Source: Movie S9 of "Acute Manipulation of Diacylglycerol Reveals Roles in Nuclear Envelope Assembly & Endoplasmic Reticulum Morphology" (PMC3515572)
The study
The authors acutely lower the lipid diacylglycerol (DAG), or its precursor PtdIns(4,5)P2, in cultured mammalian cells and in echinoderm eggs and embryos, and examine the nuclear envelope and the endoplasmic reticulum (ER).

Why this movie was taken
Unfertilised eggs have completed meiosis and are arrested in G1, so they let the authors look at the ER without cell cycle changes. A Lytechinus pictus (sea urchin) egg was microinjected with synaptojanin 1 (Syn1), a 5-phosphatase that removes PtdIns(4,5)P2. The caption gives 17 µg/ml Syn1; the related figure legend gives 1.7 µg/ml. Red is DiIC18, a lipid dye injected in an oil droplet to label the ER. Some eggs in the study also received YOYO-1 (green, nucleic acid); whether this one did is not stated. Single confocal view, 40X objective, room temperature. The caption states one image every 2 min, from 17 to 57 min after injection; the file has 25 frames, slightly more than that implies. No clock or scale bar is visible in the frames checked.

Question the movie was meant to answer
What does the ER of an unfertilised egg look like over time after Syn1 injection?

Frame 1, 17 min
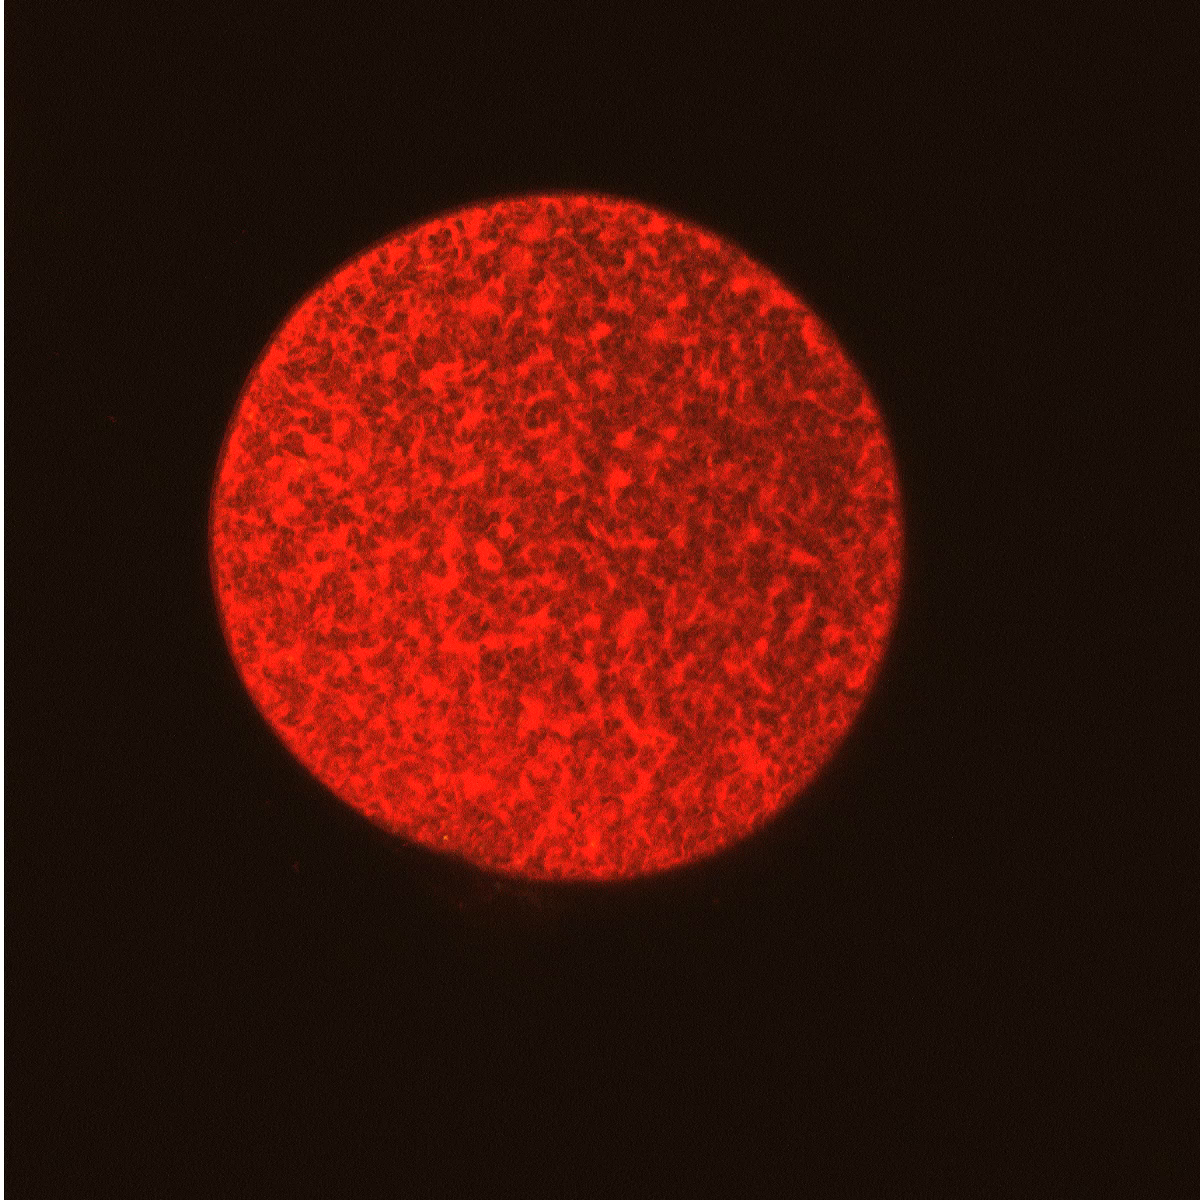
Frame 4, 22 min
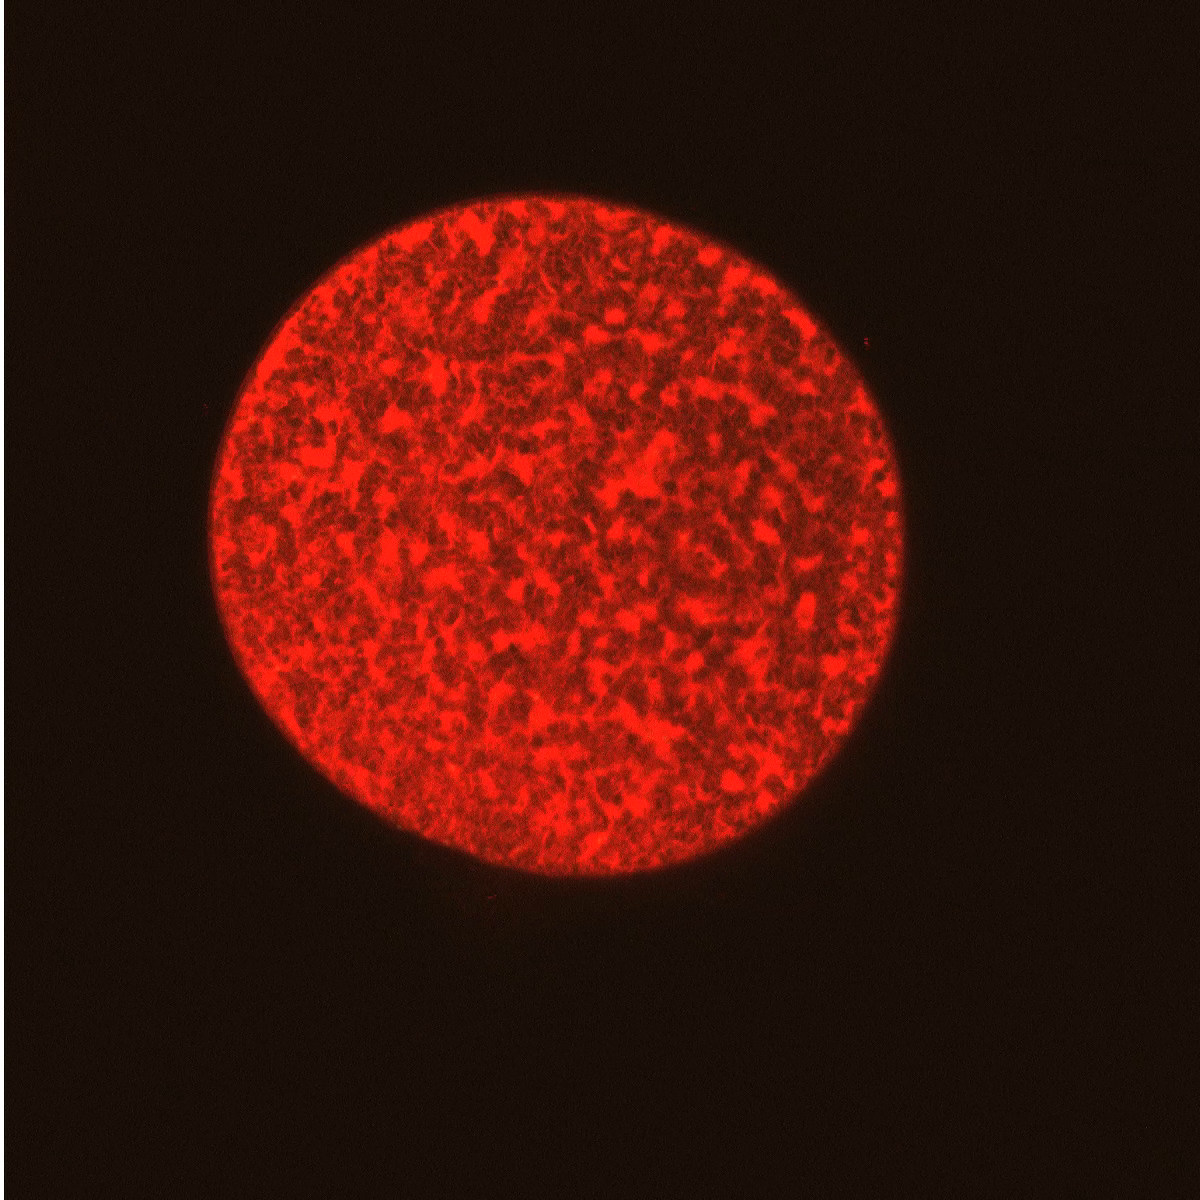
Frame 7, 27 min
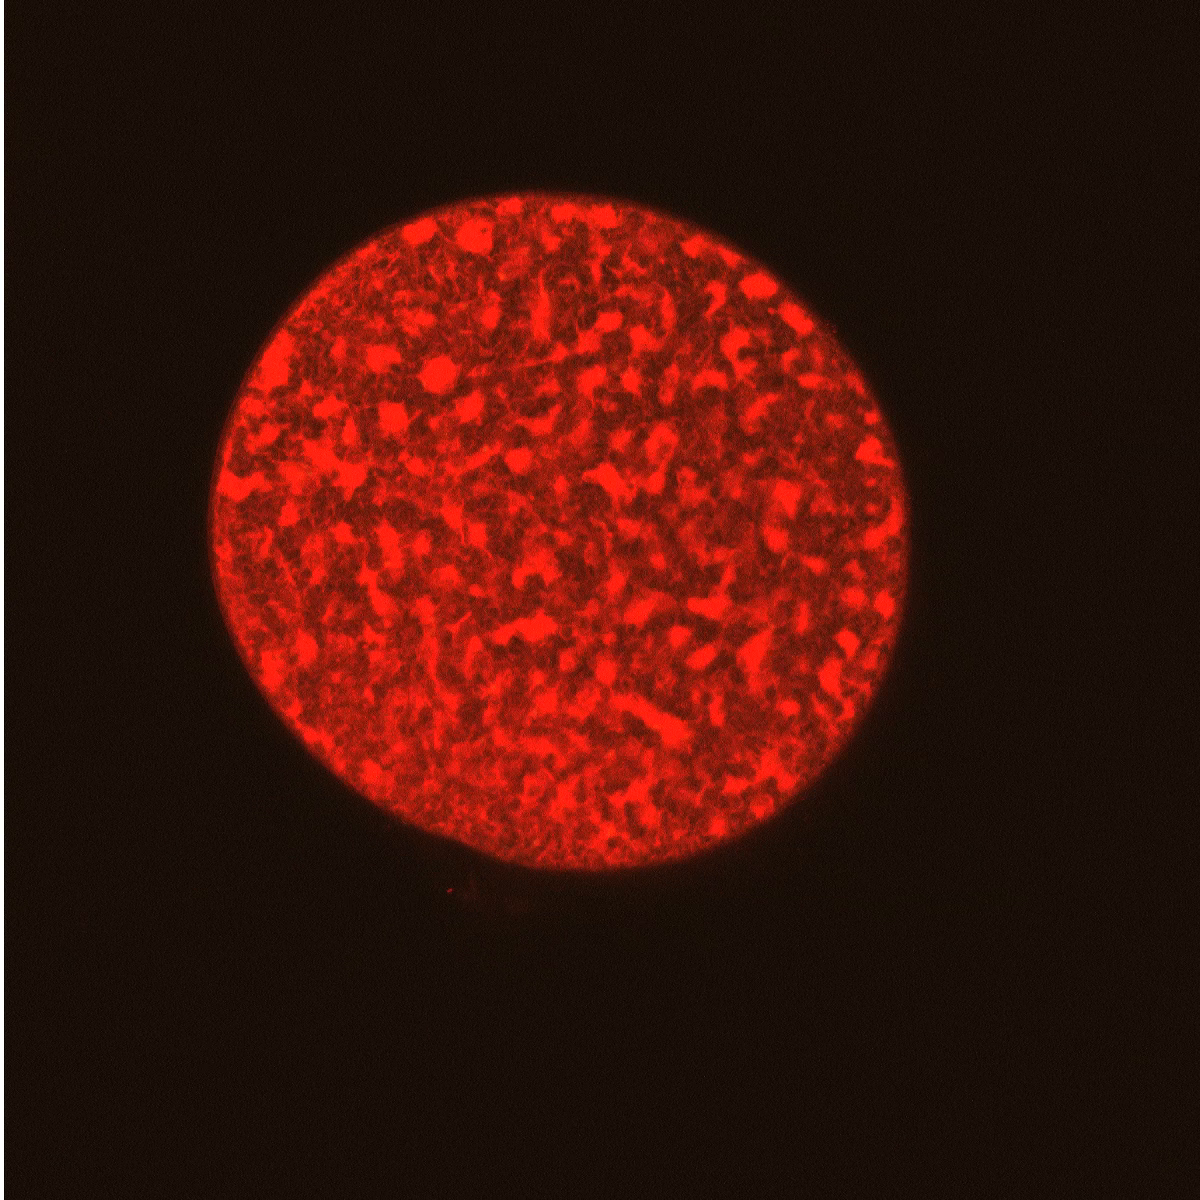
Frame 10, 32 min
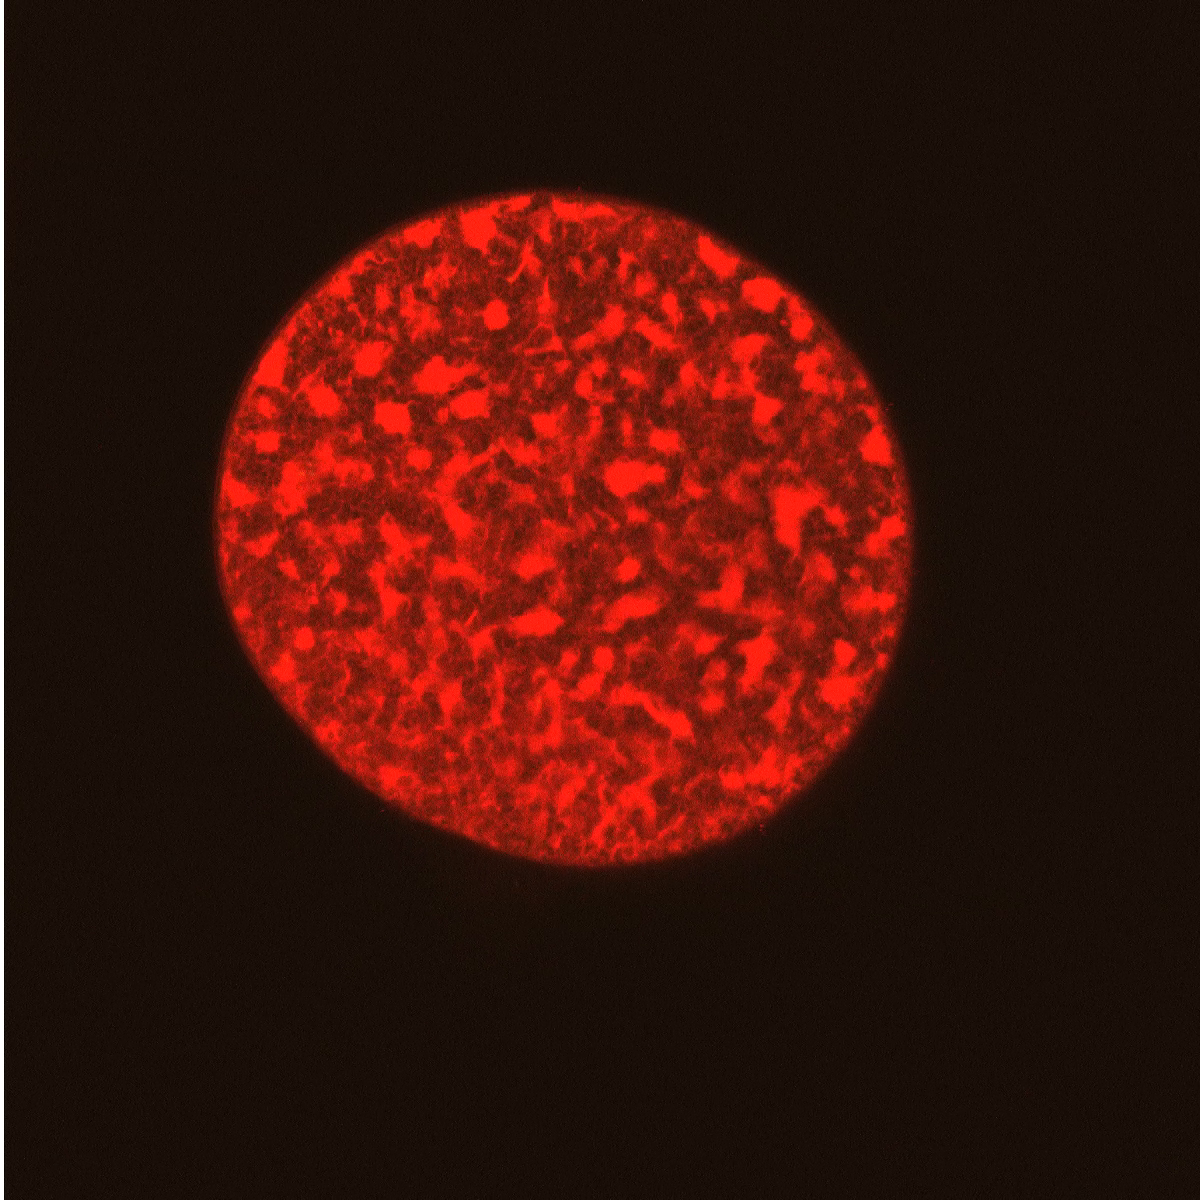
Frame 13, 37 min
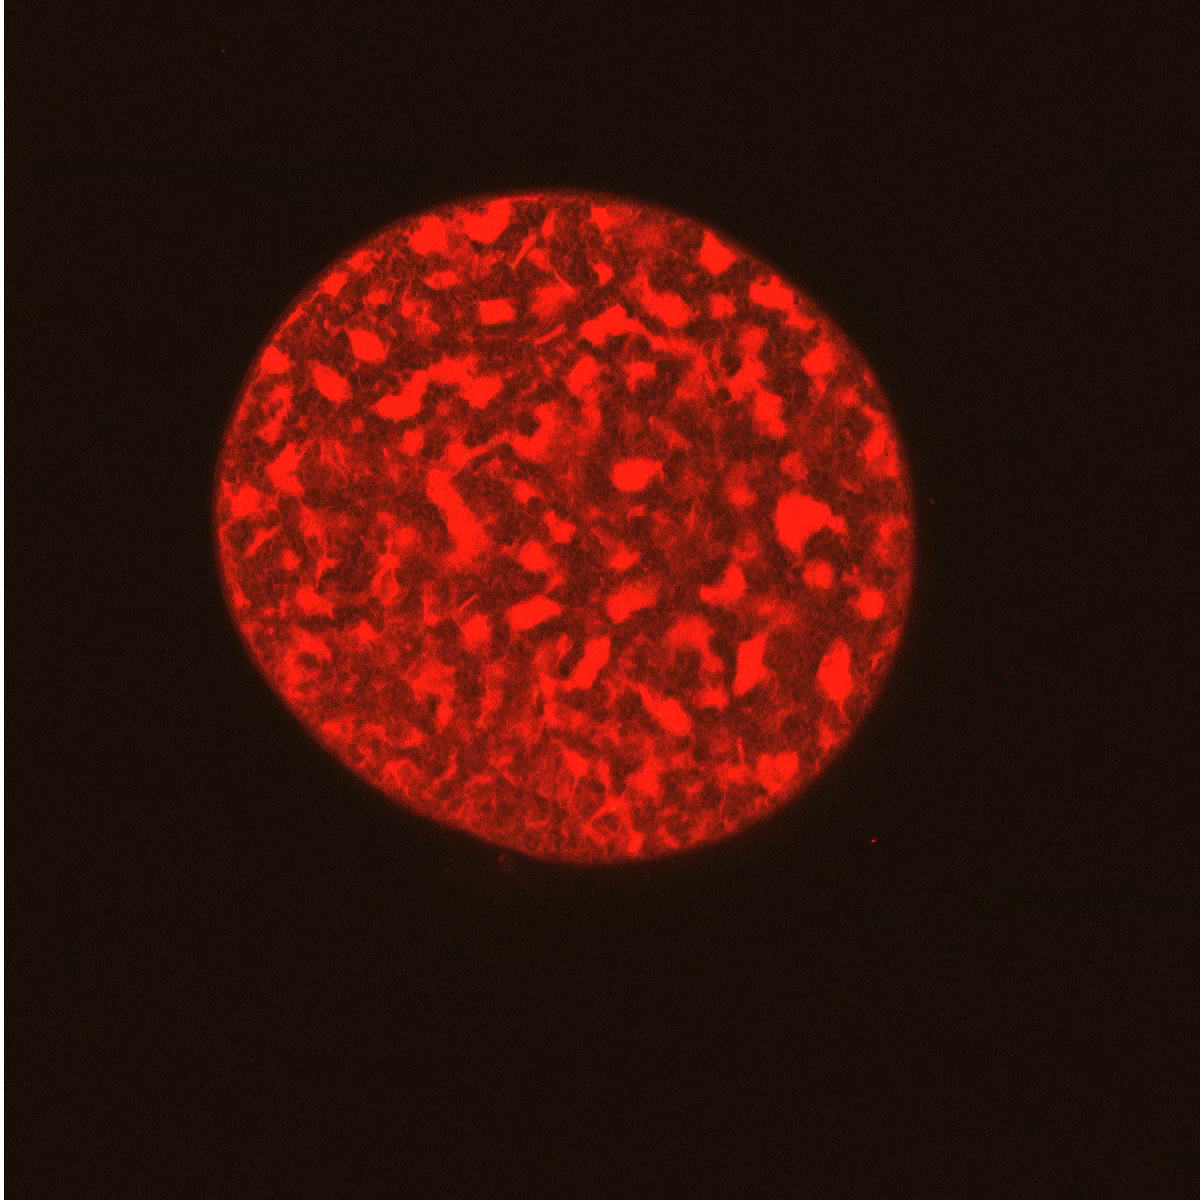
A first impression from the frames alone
The ER that responds last is in the part of the egg with the densest label at the start. In the frames, at 17 to 20 min the ER toward the later flattened side is brighter and finer than in the opposite half, where patches are already coarser. The bright, fine region then condenses last and keeps the finest mesh at 57 min, when it is no longer the brighter part. The starting state may therefore predict the local response. Inference: this region may hold more ER or a higher lipid reserve, may lie near the dye droplet, or may be the last place Syn1 reaches. An egg with regional differences in sensitivity to PtdIns(4,5)P2 loss would be new compared with a uniform response.

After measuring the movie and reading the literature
One side of an egg clumped less
In one sea urchin egg injected with a lipid-removing enzyme, the internal membrane network clumped less on the side that began with the brightest dye, most clearly in a strip at the bottom, but the brightness is probably dye still spreading, and uneven enzyme delivery could explain the rest.

What cannot be tested comes first. The movie shows one Syn1-injected egg, with no enzyme tracer, no recorded injection site and no second ER marker. No cause can be established.

In this egg (1 of 1) the ER does not coarsen evenly. Texture size rises from about 3 to 5.3-6.4 pixels in nine of twelve sectors by 57 min; a strip at the bottom, left of centre, ends at 3.8, with its two neighbours at the low end (5.0 and 5.3). The gap persists when all sectors are about equally bright, and simulated clipping cannot create a gap of that size. But 'responds last' is stronger than the data: each sector reaches half of its own contrast rise at similar times, 25-30 min on the slow side and 24-32 min elsewhere. The strip responds less.

The overlap with bright starting label is also real. Across sectors, brighter starts go with finer later texture (rho -0.48 to -0.79). Against my own preferred reading, even bright cells away from the bottom strip stay finer: 9 of 12 are below the median of dim cells at the end. Yet among the 21 bright cells brightness predicts nothing, while distance from the bottom does (rho about 0.5). Brightness and position are too closely aligned in one egg to separate further. The early contrast difference is partly display, because contrast is also lower where label is brighter in the DAG-rescued egg (Movie S10).

The brightness itself is probably dye in transit. In S10 a steeper gradient, bright on the oil drop's side, fades without comparable coarsening. A later paper on the same egg model states that DiI equilibrates from the oil through continuous ER (PMC6824487). Fading therefore need not mean loss of membrane.

For the weak response, I infer less Syn1 or local injection/contact damage (about 65%). A dye-positive cloud outside the strip hints at disturbance. It is weak support: S10 has a fainter outside signal beside its flattened side, where ER becomes slightly coarser. More ER or an intrinsic regional sensitivity remain possible, about 15% each. The single DGK egg in Fig 6G looks reversed, its brighter half coarser (by eye).

Fig 6H shows this egg, and the paper comments only on progressive coarsening. What remains new is one uneven response overlapping a dye gradient, most likely a preparation effect rather than a pixel artefact. Low interest until replicated with traced enzyme and a genetically encoded ER marker.

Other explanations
More ER or lipid reserve in the bright region, about 15%. For: bright cells as a group stay finer (9 of 12 even away from the bottom), and brightness keeps a weak partial correlation with HW. Against: no ranking within the 21 bright cells; the brightness disappears while mesh remains; Fig 6G looks reversed (1 egg, by eye).
Intrinsic regional sensitivity to PtdIns(4,5)P2 loss unrelated to label, about 15%. For: local and persistent. Against: one egg; egg axis and enzyme site unknown.
Display compression or saturation: likely adds to the early contrast difference (about 70%) but about 5% as the full cause. For: clipping lowers CV and HW; in S10 CV is lower where bright (rho -0.59 to -0.81). Against: HW gap remains when brightness is level.
Focus or section depth, about 10%. For: single plane, shape changes. Against: mesh is sharp at 57 min and edge width is not consistently greater there.
Flattening as a cause: not favoured. Radius falls most at 210-225 deg (-7.5 to -7.8 half-scale px) but also at 45-90 deg (-5 to -6.5), where coarsening is strong.

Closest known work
Nearest: PMC6824487 (opened, in part: search passages and most of Results). Same unfertilised L. pictus egg, DiI-in-oil label, DAG depletion with DGK producing sheet regions among tubules; DiI equilibrates through the ER; enzyme traced with FITC-dextran; injection-damaged eggs excluded. No dependence on egg side or starting label in what I read. 
PMC3515572 (opened): this egg, coarsening reported, side difference shown but unremarked. 
PMC3227640 (opened in passages): Xenopus egg ER patches differ modestly between hemispheres during maturation; no lipid depletion. 
Left as new: only that coarsening was uneven across one Syn1-injected egg and overlapped the initial dye gradient.

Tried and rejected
Corrected after recheck: my earlier claim that brightness explains almost nothing was too strong. The straight-axis partial correlation could not separate brightness from position, since position given brightness was also near zero (-0.20 to 0.15); the 48-cell test leaves a weak brightness term. My earlier claim of a clear delay was also narrowed, because own half-rise times do not differ. CV alone rejected as a measure (brightness lowers it). Pure display artefact and a general flattened-side rule rejected. The cloud as a common cause is not supported by S10. Green channel gave no visible enzyme tracer. First sector script gave no output and was rerun. Seven searches found no report of this link.

